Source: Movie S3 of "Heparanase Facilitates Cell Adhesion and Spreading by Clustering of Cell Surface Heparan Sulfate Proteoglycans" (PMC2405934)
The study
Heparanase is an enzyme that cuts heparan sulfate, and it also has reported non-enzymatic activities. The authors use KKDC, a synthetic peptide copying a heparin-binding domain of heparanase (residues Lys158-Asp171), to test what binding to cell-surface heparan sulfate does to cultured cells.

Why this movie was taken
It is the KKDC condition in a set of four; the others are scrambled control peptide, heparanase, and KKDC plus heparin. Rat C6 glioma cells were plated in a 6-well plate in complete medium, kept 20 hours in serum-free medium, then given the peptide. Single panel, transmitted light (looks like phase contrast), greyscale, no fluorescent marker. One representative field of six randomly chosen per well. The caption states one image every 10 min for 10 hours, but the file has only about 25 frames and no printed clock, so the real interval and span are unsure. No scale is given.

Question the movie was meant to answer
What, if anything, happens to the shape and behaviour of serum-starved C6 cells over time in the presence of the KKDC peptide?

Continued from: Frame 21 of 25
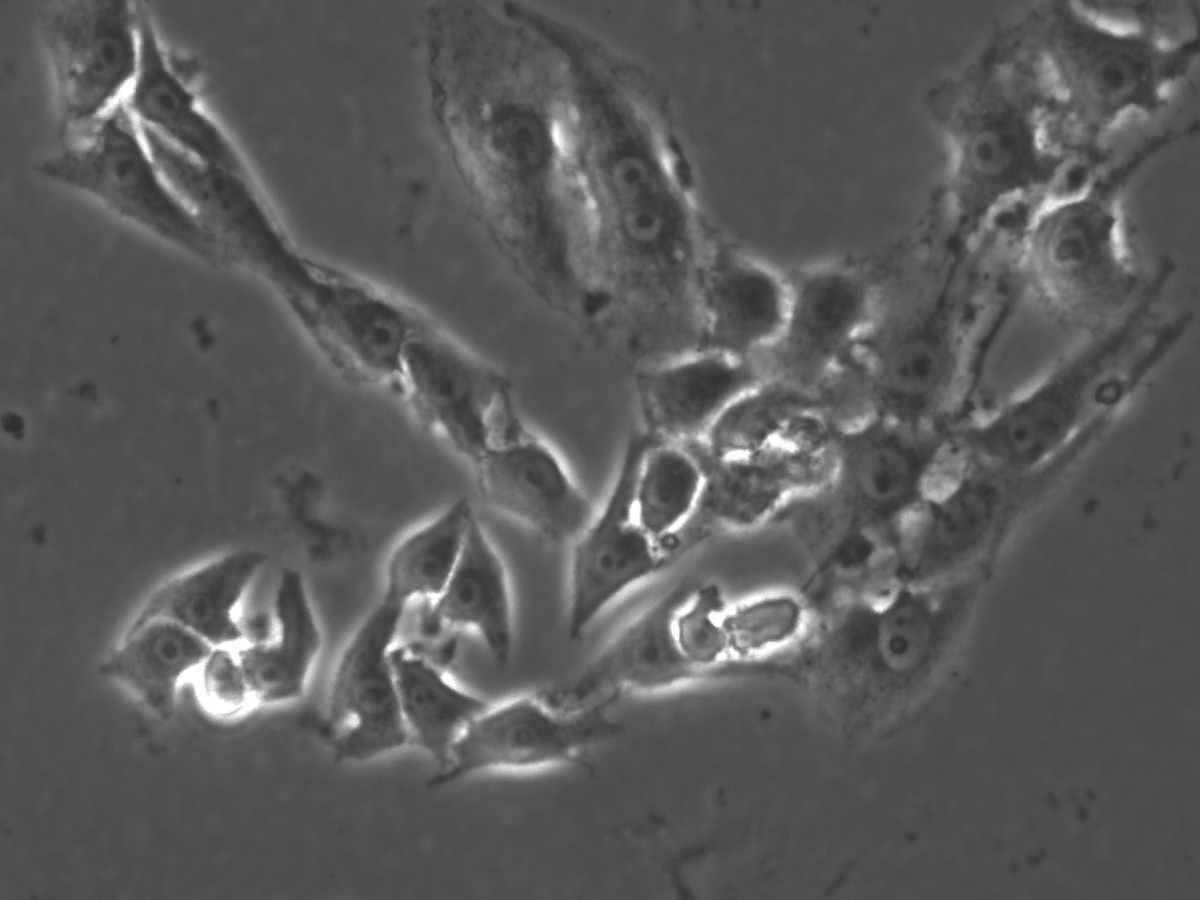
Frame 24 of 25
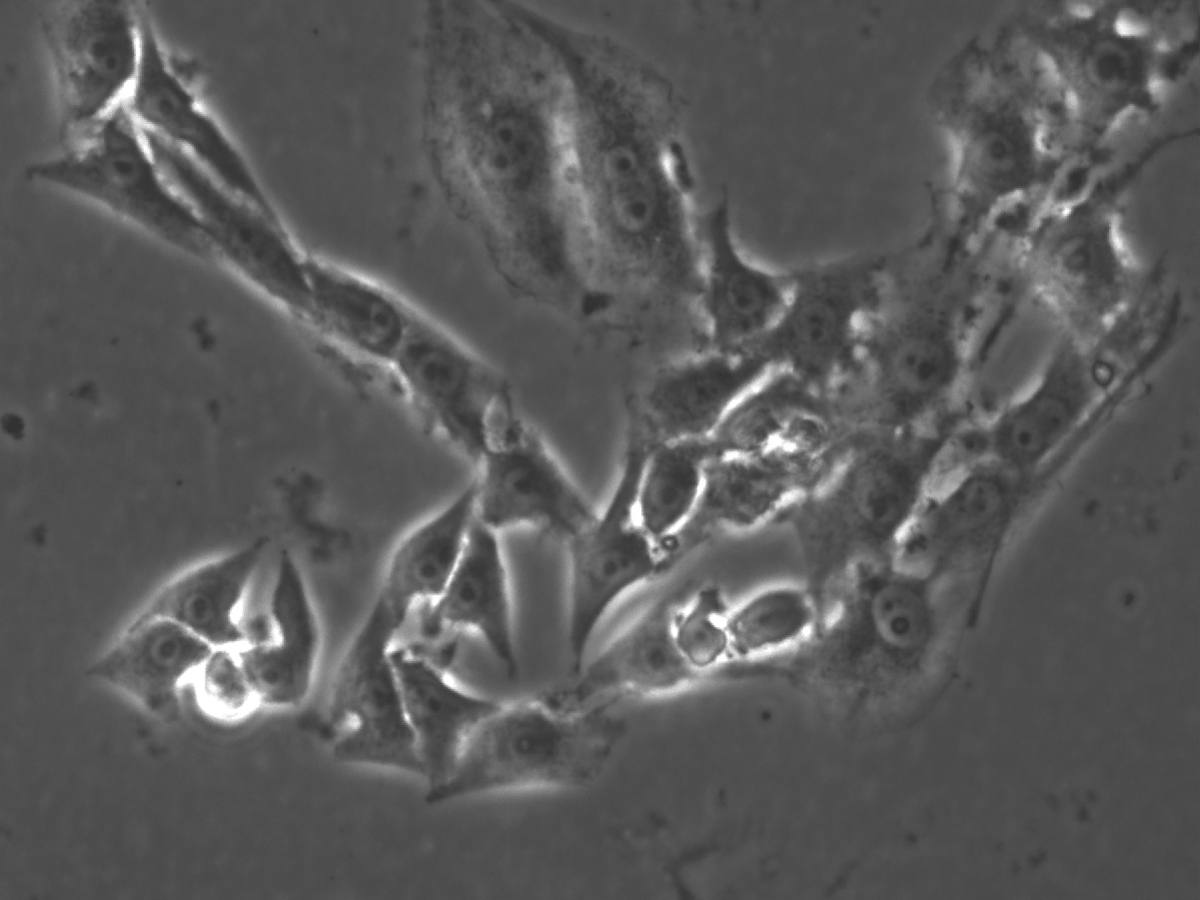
The newest daughters are respreading within about three frames, so adhesion machinery still rebuilds late in the movie, though less quickly than in the pair at the cluster's edge, which flattened in one. Both daughters of the triangular cell have flattened enough to show nuclei; one sends a pointed process beside the large upper cell, while the other merges with cluster lamellae. Below them, the tapered cell flattens too, but its suspected sister against the granular patch remains unclear, leaving that division unconfirmed.

The network is also closing. The oval cell's colony reaches the lower cell of the chain, which still touches the central cluster; its free edge becomes concave, as expected when contraction pulls an edge between anchored points. Such contacts could be cadherin-based. The lowest cell of that colony replaces its spikes with a broad, thin lamella, a shift consistent with Rac-driven branched actin.

The quartet's lowest cell stays round, so spreading is widespread but not universal. Sustained spreading fits KKDC engaging heparan sulfate, but the controls must decide.

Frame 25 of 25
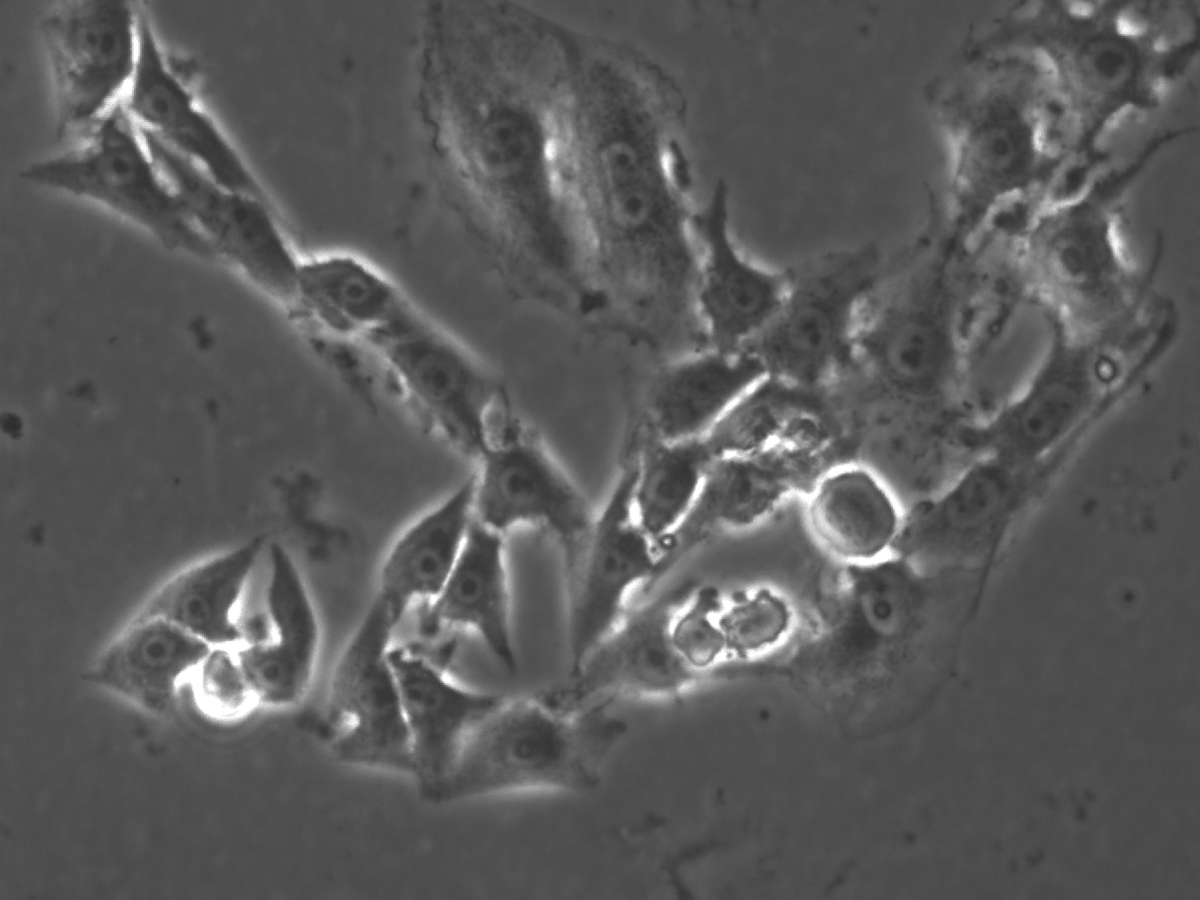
A well-spread cell in the central cluster has apparently entered mitosis, so the population is still cycling as the movie ends. Flat with a visible nucleus one frame ago, it is now a round body with a strong halo and no clear nuclear outline. Short bright links still join it to neighbours, perhaps retraction fibres, and gaps open where its lamella lay. No cleavage is visible, so its stage is uncertain.

Contraction gains elsewhere too. The formerly isolated bipolar cell has drawn up along its upper side, regaining a bright edge and leaving dark scraps where its lower margin lay; its nucleus is clear, so this looks like retraction, not mitosis. The thick cell below the cluster has lost its smooth outline and become knobbly and granular, like its small companion. Actomyosin pressure probably drives this blebbing; apoptosis is possible, but one frame cannot show whether it is reversible.

Beside the granular patch, the suspected sister now shows a nucleus-like outline, modestly supporting the earlier division. Most other flat shapes and colony contacts persist, while the quartet's lowest cell stays round. Overall, starved cells spread, linked up and kept dividing with KKDC present; whether KKDC caused this rests on the controls.

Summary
C6 cells set their shape by balancing adhesion and actin-driven protrusion against myosin contraction; integrins and heparan sulfate-bearing syndecans link them to matrix. Times are frames, because the interval is unsure (about 25 min if the movie spans 10 h). At frame 1 the population was mixed: compact cells with strong halos beside already flat ones. By frames 3-6 many compact cells had flattened, including some not seen to divide. The isolated bipolar cell followed by frame 9, the oval cell's daughters by frame 15, and most of the quartet by frames 18-21. Cell-covered area grew by roughly 30-45%, and the bright-halo share of it fell from about a quarter to an eighth. Contacts joined the chain to two groups by frame 15 and the small colonies to it by frame 24. At least eight divisions occurred; daughters respread in one to three frames in the cluster, more slowly in small colonies. Rac-driven protrusion probably outpaced contraction, but no signalling was imaged. At frame 25 one flat cell had rounded, apparently entering mitosis, and the bipolar cell had partly retracted.

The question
In KKDC, serum-starved C6 cells lost their compact shape, spread into thin lamellae and linked into a network while continuing to divide: compare frames 1, 6, 15 and 25. The controls answer the causal question only partly. The field deposited as scrambled peptide gained about 20% area; its spindle chains and small pair stayed mostly compact. The heparanase field gained about 60%, with one cell staying round. This favours KKDC promoting spreading, and a review reports that the peptide does so with Rac activation [PMC7879983]. But each condition is one field of different density, and the control also shows slow flattening and quick post-mitotic respreading. The file labelled KKDC plus heparin is frame for frame the same as the scrambled-peptide file, so one label must be wrong. These movies therefore cannot test heparan sulfate dependence, and even the control's identity is uncertain. The response was not universal: the quartet's lowest cell stayed round.

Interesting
Division continued despite starvation. C6 cells carry a mutant p16/Ink4a locus and express no p16 [PMC9113334], which may let them bypass growth-factor checkpoints. I am confident of the divisions, which also occur in the control and heparanase fields, so they need no KKDC. EdU labelling and mitotic counts across verified conditions would test any effect on rate.

One large flat cell above the cluster appears to hold two nuclei, visible from early to late frames, and was never seen to divide. It could be a product of failed cytokinesis, arrested afterward. I am moderately sure, as overlapping cells or one pinched nucleus could mimic this; DNA and membrane staining with longer tracking would decide.

Two thick neighbours between the chain's lower cells and the large fan-shaped cell never settled flat. One stretched into a rod by frame 7, withdrew by frame 15 and became knobbly at frame 25; its small companion was granular much earlier. They may be dying, or sitting on other cells without reaching the plastic. I am sure of the shape changes but not their cause. Annexin V with a caspase reporter, plus confocal sections, would separate these.

